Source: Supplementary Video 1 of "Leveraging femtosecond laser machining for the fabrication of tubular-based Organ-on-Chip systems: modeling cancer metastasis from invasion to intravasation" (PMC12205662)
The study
The authors build a PDMS chip with two tubular channels, each open along its length through a 30 µm slit to a central collagen I channel. One tube is lined with human endothelial cells (HUVECs) as a model vessel, the other with normal human breast epithelial cells (MCF10a) as a model breast duct. They add breast cancer tumoroids to the duct and study cell behaviour.

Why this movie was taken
It is the live recording of the triculture of MCF10a, MDA-MB-231 (invasive breast cancer line) and HUVECs, after about 6 days in culture, on a microscope inside the incubator. Green is HUVECs (GFP); the grey image is transmitted light, and no other colour is described. Single panel. The collagen lies between vessel and duct; the paper's stills put the vessel left and the duct right, but this file appears rotated, with the green vessel side at the top and the duct side at the bottom. No clock or scale bar is printed; the frame interval is not stated. The related stills span up to 555 min.

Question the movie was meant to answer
How do cancer cells and endothelial cells behave over time near the border between collagen and vessel?

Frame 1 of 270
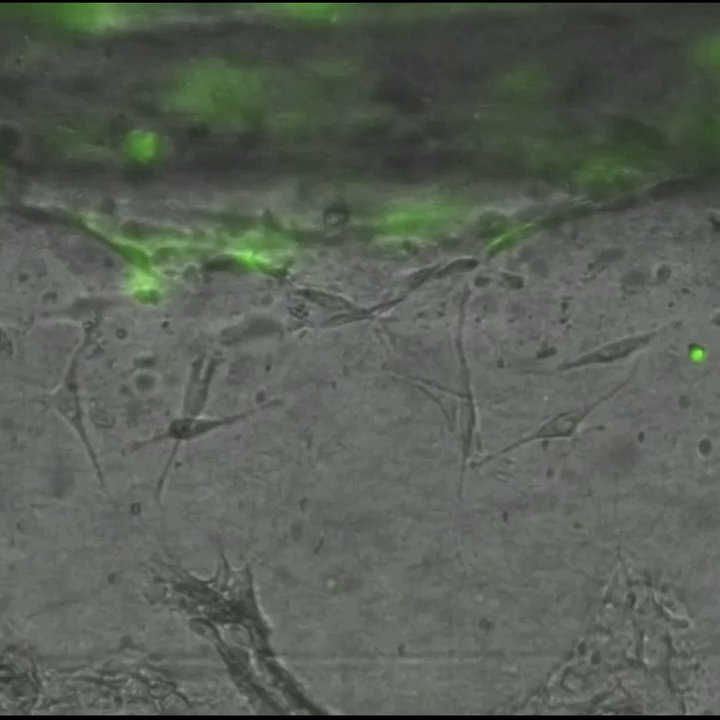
After about six days of triculture, a model vessel and a model breast duct face each other across collagen I, and cells from both sides have entered or reached the gel between them. HUVECs line the vessel and normally hold together through VE-cadherin junctions as a barrier. MCF10a cells form the cohesive duct epithelium. MDA-MB-231 cells, in contrast, are mesenchymal-like and in other collagen gels crawl singly, pulling on fibres and squeezing through or digesting the matrix. The recording asks what happens where such cells meet the endothelium.

GFP marks HUVECs along the vessel wall, and at the border some bulge into the collagen, either as early sprouting or as cells that settled in the slit. GFP is patchy, partly because the tube curves out of focus, so gaps in signal do not prove gaps in the lining. Spindle-shaped, GFP-negative cells with long thin processes lie singly in the gel, and a few form an end-to-end chain close to the endothelium. Their shape suggests MDA-MB-231, though without a marker this remains an inference. On the duct side, thick multicellular strands enter the collagen, one with spiky protrusions at its tip, suggesting collective invasion, perhaps by MCF10a or a mixture. Whether the spindle cells are migrating toward the vessel cannot be judged from one frame.

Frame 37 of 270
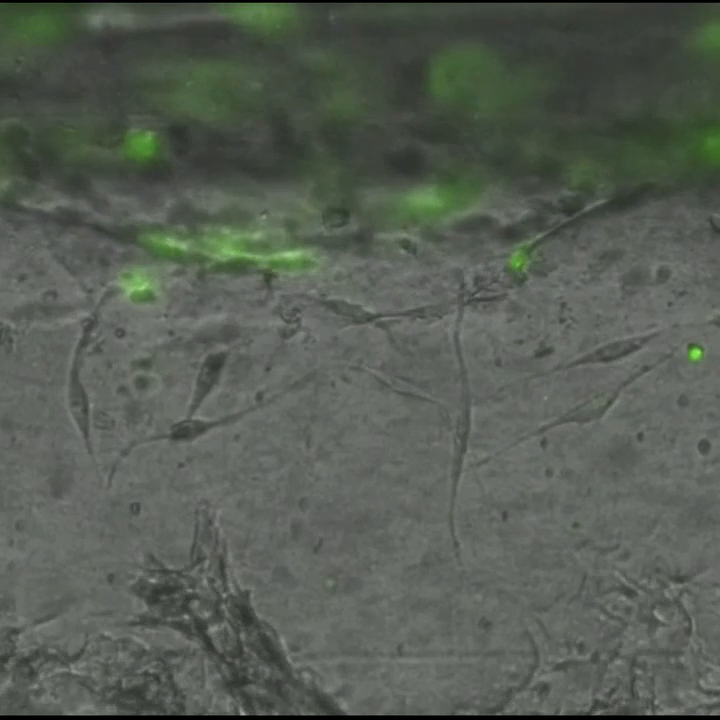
The HUVECs at the border are remodelling their adhesions rather than steadily sprouting. The oblique GFP strand at one side of the bulge withdraws, its neighbours stretch along the border, and a rounded HUVEC remains at the gel edge. At the other side, a flattened HUVEC keeps its shape at first, then contracts into a compact body in the collagen, trailing a thin process along the vessel edge. Actomyosin contraction after loss of adhesion probably drives this; it could also be an early sprout tip or a dying cell.

Before that, the end of the spindle-cell chain reaches this HUVEC and pulls back. The order permits an influence of contact but does not prove one. Other spindle cells mainly probe in place, and one lengthens toward the duct, so there is no general migration toward the vessel. The duct strand, however, pushes a pointed protrusion vesselward, supporting collective invasion, while the neighbouring mound loosens into elongated cells.

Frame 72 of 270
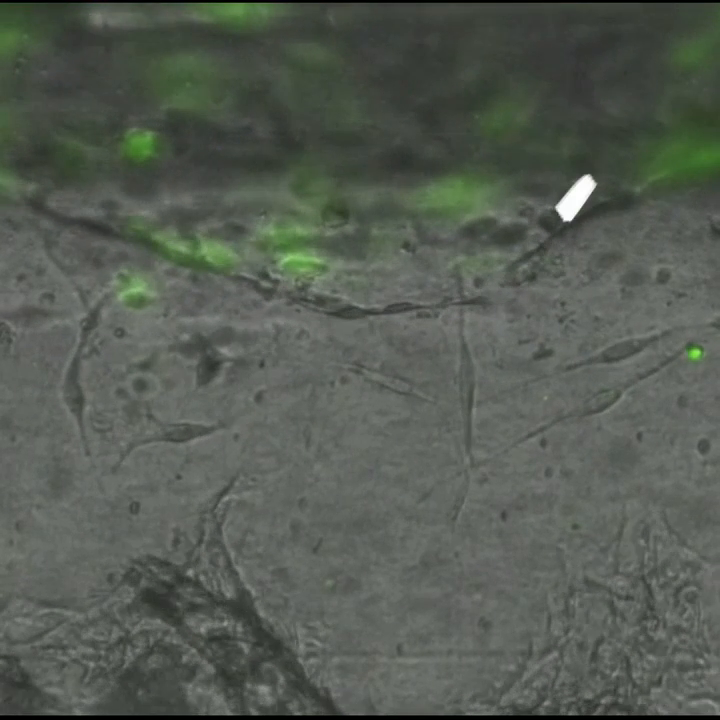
The HUVECs reposition along the collagen border while GFP-negative cells align there. The compact HUVEC backs slightly toward the vessel and flattens into a thin crescent, then continues as a faint, broader patch that slides along the border toward the vessel-side tip of the upright spindle cell. Thinning or loss of focus could account for its dimming. This re-spreading and sideways crawling make the earlier idea of a dying cell less likely and argue against a sprout tip. The endothelial band on the other side also splits and shifts slightly vesselward.

The spindle-cell chain reaches toward the compact HUVEC again just as it retreats, then breaks back. Later its cells slim and join a dark strand along the border, while another GFP-negative strand extends into the place the HUVEC left; a gap separates the two. Contact repulsion or traction on shared collagen could displace the HUVEC, but independent endothelial crawling followed by filling is equally possible. If these are MDA-MB-231, they are lining the vessel, not visibly entering it. Meanwhile the duct strand sharpens and advances modestly.

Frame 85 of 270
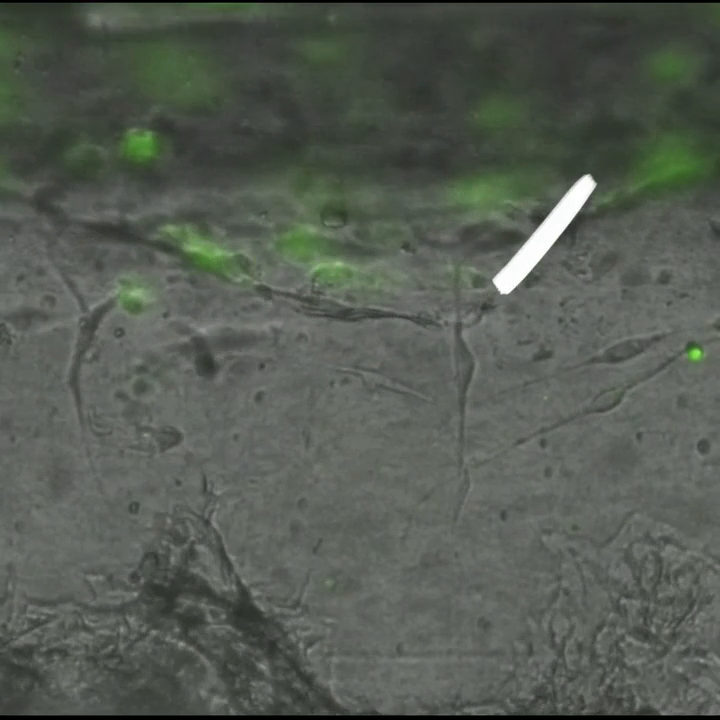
The GFP-negative cells along the border make and break links with one another, so they form a dynamic chain rather than a fixed barrier. The dark strand first parts beside the upright spindle cell, leaving a short piece beyond it, then becomes continuous and bends toward the strand that occupied the HUVEC's former place, closing the earlier gap. It has parted again by now. Cycles of protrusion, adhesion and contraction probably drive this, although overlap in depth could mimic contact, and the lengthened pointer hides much of the second strand.

HUVECs keep remodelling: one rounds and re-spreads as it shifts along the border, as does the neighbouring band. The faint HUVEC patch briefly brightens, which supports survival over death, then fades again as it continues along the border and comes to overlap the upright spindle cell's vessel-side tip. No GFP-negative cell visibly enters the vessel.

In the gel, one spindle cell shifts its body toward the rounded HUVEC, while another retracts its processes and becomes compact. The duct strand's pointed tip splits and shortens, so its advance was not steady.

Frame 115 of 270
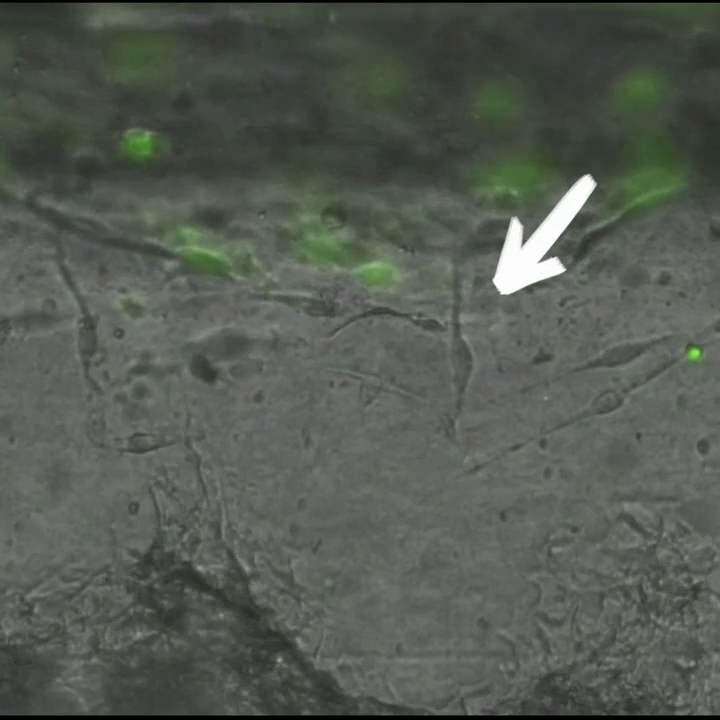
The border chain loosens around the upright spindle cell, which loses links on two sides. The short GFP-negative piece pointing toward the HUVEC's former place shrinks and disappears, reopening that gap. The dark strand on the other side shortens, extends a thin process back to the upright cell, then contracts again. The upright cell also loses its long duct-side process, while its vessel-side process becomes clearer up to the endothelial edge. This suggests polarisation toward the vessel, but not entry.

Meanwhile HUVECs close in on this cell from both sides, arguing against uniform endothelial retreat. A bright border HUVEC shifts along the gel edge toward it, and the faint HUVEC patch slides in from the other side until it spans the vessel-side process, then thins. The process could lie beside, under or between these cells; a single plane cannot tell. Farther along, a HUVEC band sharpens beside a dark process, either a GFP-negative neighbour or a dim endothelial extension. The rounded HUVEC shrinks and dims as the nearby spindle cell loses its branch toward it; death, spreading or defocus could explain the dimming.

The duct strand resumes its advance, sending thin tips up to the formerly compact gel cell, which has re-elongated. These tips probably probe the collagen before the cohesive body follows.

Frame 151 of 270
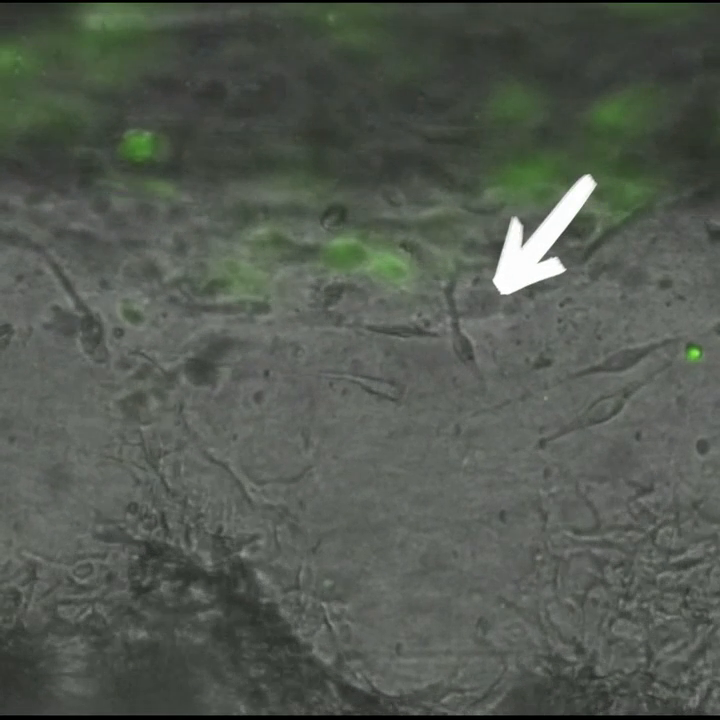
The cells at the border now mostly contract and uncouple. A dark GFP-negative strand that ended on a compact border HUVEC parts from it, then shortens and fades toward the vessel edge, while the HUVEC broadens and dims. Loss of a mechanical link followed by re-spreading could explain this, but a focal shift could too. A thin GFP streak appears briefly at the vessel wall, perhaps a stretched HUVEC entering focus.

The upright spindle cell briefly regains its link to the border chain, then pulls in its duct-side end while its vessel-side tip gives up far less ground. This lopsided shortening is what rear release in a cell polarised toward the vessel would produce. Ahead of it, the faint HUVEC signal that had spanned its tip lifts back vesselward, while neighbouring bright HUVECs draw together and shift toward it, so proximity does not simply repel endothelium. I see no entry into the vessel.

Other gel cells retract duct-side processes with little net travel. The duct strand's compact point splays into thin branches, one reaching sideways; the nearby gel cell can no longer be distinguished, so it may have joined them. This suggests cohesive invasion is loosening into more individual protrusion.

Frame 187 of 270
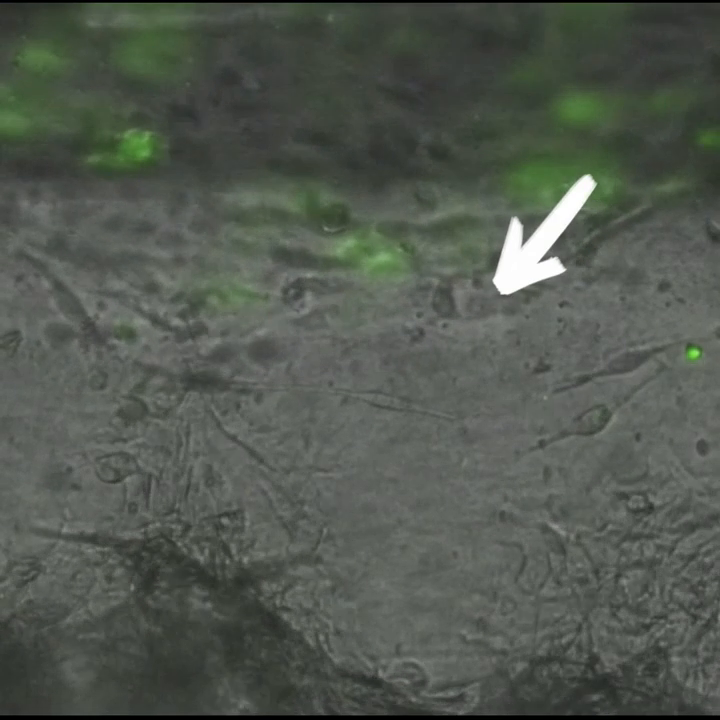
The upright spindle cell has pulled its body through the collagen into the endothelial border. It stays elongated at first, then withdraws its duct-side end within about one image interval and becomes compact beside GFP-positive endothelium. Rear release and actomyosin contraction probably drive this; rounding for division is possible, but no division is seen. Its whole body now lies beyond the edge of the smooth collagen, where the border chain ran, and occupies ground the faint HUVEC signal has vacated by receding vesselward. The authors' caption describes a single MDA-MB-231 cell intravasating while two HUVECs open the way, and this is probably that event. The frames support entry into the border zone as endothelium gives way, but not arrival in the lumen, which one focal plane cannot show. The cell's horizontal chain neighbour stands alone briefly, then vanishes by contraction or defocus.

The HUVECs keep remodelling: the paired border cells merge into one patch, another HUVEC at the wall extends a short lateral lobe, and the oblique GFP strip beyond the pointer withdraws.

Farther along the border, another spindle cell draws its body vesselward. A gel cell instead stretches into a very long, thin process running along the border. From the duct, fine parallel projections fan vesselward beside a newly rounded cell. They may be cell processes or collagen aligned by traction, consistent with loosening invasion.

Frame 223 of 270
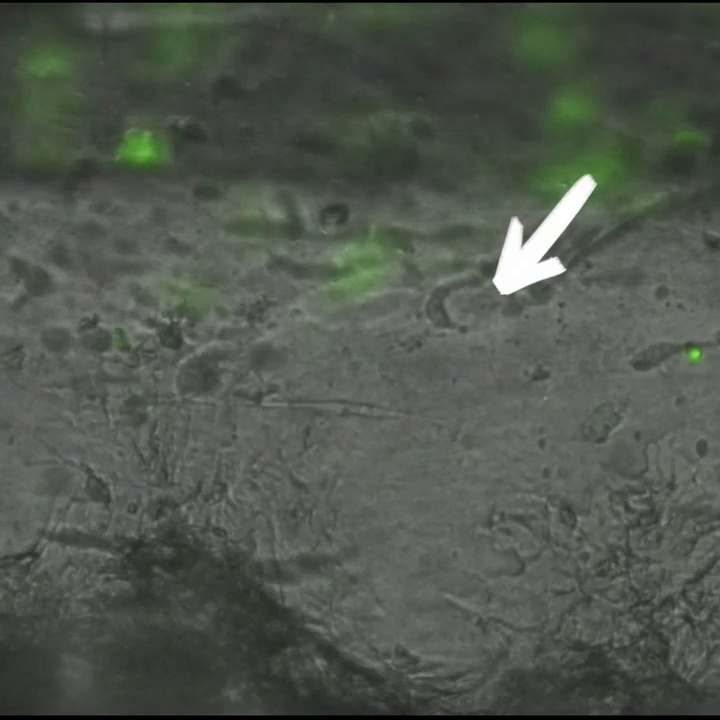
The spindle cell that reached the endothelium now spreads along its gel-side margin, with no further movement toward the lumen visible. Its compact body re-elongates into a curve, with one end following the border and the other at the collagen edge. This weakens division as the reason for its rounding and suggests it is crawling along the edge or bending around something unseen. In Matrigel cultures, MDA-MB-231 cells also crawl along HUVEC networks and sometimes penetrate them (PMC8331046).

GFP-negative cells also divide in the gel. One on the same side withdraws both long processes, becomes a sphere crossed by a bar resembling a metaphase plate, holds that state for several images, and has now stretched across the plate into an irregular, mottled outline, as expected at anaphase or early cytokinesis. Beside the duct strand, the newly rounded cell becomes lobed and separates into two bodies, probably a second division. Local growth therefore adds cells alongside invasion. The dividing cell's neighbour and the spindle cell at the far end of the border retract their duct-side ends and shorten vesselward, consistent with rear release.

At the border, a branched GFP-negative cell collapses into a granular clump and its neighbour breaks up visually, from strong contraction or perhaps death. The nearby HUVEC dims and shifts along the edge, while the bright HUVEC at the wall withdraws its lobe. The duct's fine projections persist without clear advance.

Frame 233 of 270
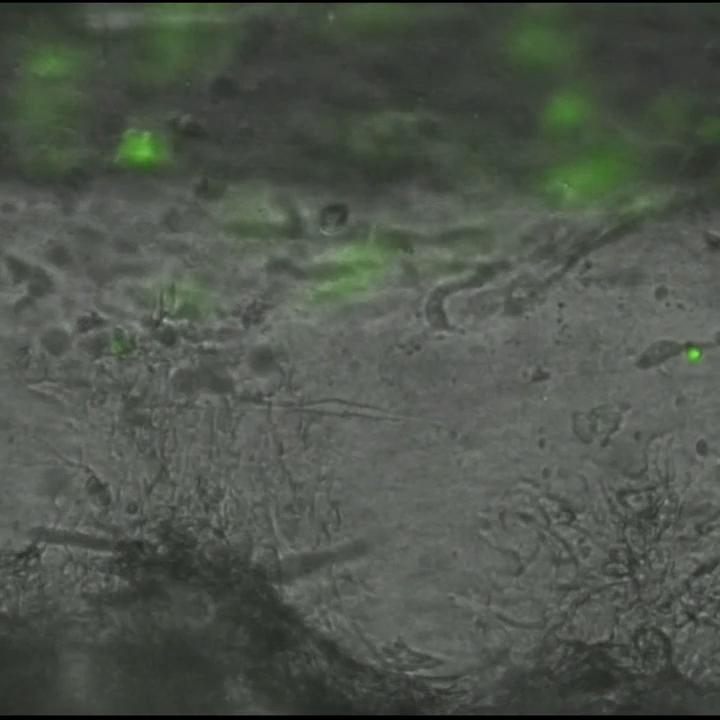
The spindle cell at the endothelial border continues to lie along it rather than moving deeper, and because only one new image separates this moment from the last note, small differences are single-step changes. Its curved body straightens slightly at the collagen end, while its other arm can be followed obliquely along the endothelial edge. The authors' pointer has gone, so the neighbours it hid are exposed rather than newly arrived: a granular cell or cluster, and a slender GFP-negative strand running to the GFP-positive vessel edge. The strand's end merges visually with endothelium, so this could be contact or overlap in depth, and does not show intravasation. Two smooth rounded bodies beside the pointer do change, becoming granular and irregular, perhaps from membrane ruffling or blebbing.

The dividing gel cell widens and becomes lobed, with a notch between two parts, consistent with cytokinesis in progress though the daughters are not yet apart. Farther along, the collapsed clump at the border disperses and the large curved cell below it loses its outline, through spreading, breakdown or defocus. A HUVEC deep in the vessel fades. Beside the duct mass, a straight strand sharpens without clear vesselward advance.

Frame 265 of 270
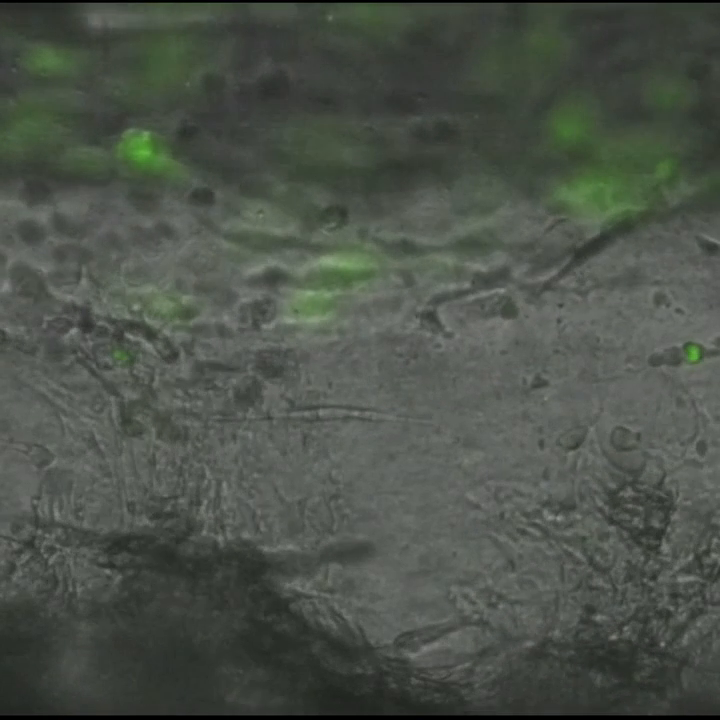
The GFP-negative cells increasingly lie along the endothelium, still without visible entry into the lumen. The curved spindle cell flattens further along the border, keeping a short foot in collagen, while the granular cell beside it compacts. The oblique strand thickens and can be followed along a HUVEC patch that broadens and brightens. Shared adhesion or contact guidance by the collagen edge could align them, but overlap in depth remains possible.

In the gel, the mitotic cell completes its division: its lobes separate into two rounded bodies with small fragments or blebs between them, and both then re-spread into angular shapes and stay close together. The continuous sequence makes a neighbour moving in unlikely.

Where the border clump collapsed, dark elongated cells reappear and lengthen, which weakens death as the explanation. A thin process briefly reaches from a body at the vessel edge toward this region, then withdraws.

The bright wall HUVEC re-extends a lobe toward the collagen, and the merged border HUVECs partly separate, so the endothelium stays motile. At the far side, a spindle cell shortens against a GFP spot. The duct projections grow denser in places without a clear advance.

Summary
The chip sets two migrating populations against each other across collagen: HUVECs lining the vessel, and cells entering the gel from the duct side. Spindle-shaped, GFP-negative cells, probably MDA-MB-231, crawl by extending processes, pulling and releasing their rear. The file holds 45 distinct images, each kept for six frames; an interval of 15 min would fit the stills' 555 min, but that is a guess, so times are frame numbers.

At frame 1 these cells lie singly in the gel or form a short chain near bulging HUVECs. By frame 72 a compacted HUVEC has re-spread and is sliding along the border toward the upright spindle cell, while GFP-negative strands line the border. These links break and re-form through frame 115, as HUVECs close in on the upright cell from both sides. By 151 it has pulled in its duct-side end. It enters the endothelial border by 187, compacts, curves along the border by 223 and flattens further by 265. HUVECs keep rounding, spreading and shifting throughout. One gel cell divides (frames 199–241) and another probably does (193–211). From the duct, a cohesive strand sharpens vesselward by 72, then loosens into branches by 151 and fine projections that persist to 265. Beside the second duct-side mound, cellular texture spreads from about a quarter to more than four fifths of the nearby gel.

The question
The movie answers partly. GFP-negative cells reach the border, make transient links and increasingly align along the endothelium (frames 72, 187, 223 and 265), while HUVECs retract, re-spread and slide without sustained sprouting. Some HUVECs give ground near GFP-negative cells, but others move toward them, so simple repulsion does not fit. The authors' caption describes a single MDA-MB-231 cell intravasating while two HUVECs open the way. The frames support the first part of that: the upright cell's body passes the edge of the smooth collagen into ground from which HUVEC signal has receded (frames 109–187). I saw no cell arrive in the lumen, and it later lies along the gel-side margin of the GFP signal; one focal plane cannot settle entry. The spindle cells carry no marker, so MDA-MB-231, MCF10a and HUVECs with dim GFP cannot be told apart with certainty. There is also no control without cancer cells.

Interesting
1. The upright spindle cell travels into the border, compacts, then spreads along it (frames 151–265). It may be intravasating, as the authors state, or be held and redirected by the endothelium or its matrix. In other cultures MDA-MB-231 cells both crawl along and penetrate HUVEC networks (PMC8331046). I am confident of the sequence, less of the outcome. Labelled cancer cells in 3D imaging, with a lumen tracer and with and without HUVECs, would decide.

2. A border HUVEC slides along the gel edge to the upright cell's tip, and a GFP-negative strand occupies the place it left (frames 37–97); its signal later recedes vesselward as the cell arrives. Cancer cells may displace endothelium by traction, or fill space it vacates. My confidence in cause is low. Traction mapping, VE-cadherin imaging and HUVEC-only controls would test this.

3. The duct strand changes from a pointed, cohesive tip to many fine projections (frames 72–265). Invasion may shift from collective toward individual, with division adding cells in the gel, though some projections could be collagen aligned by traction. I am moderately sure of the change, unsure of its makeup. Separate labels for MCF10a and MDA-MB-231, E-cadherin staining and collagen reflectance imaging would identify who leads and what the fibres are.

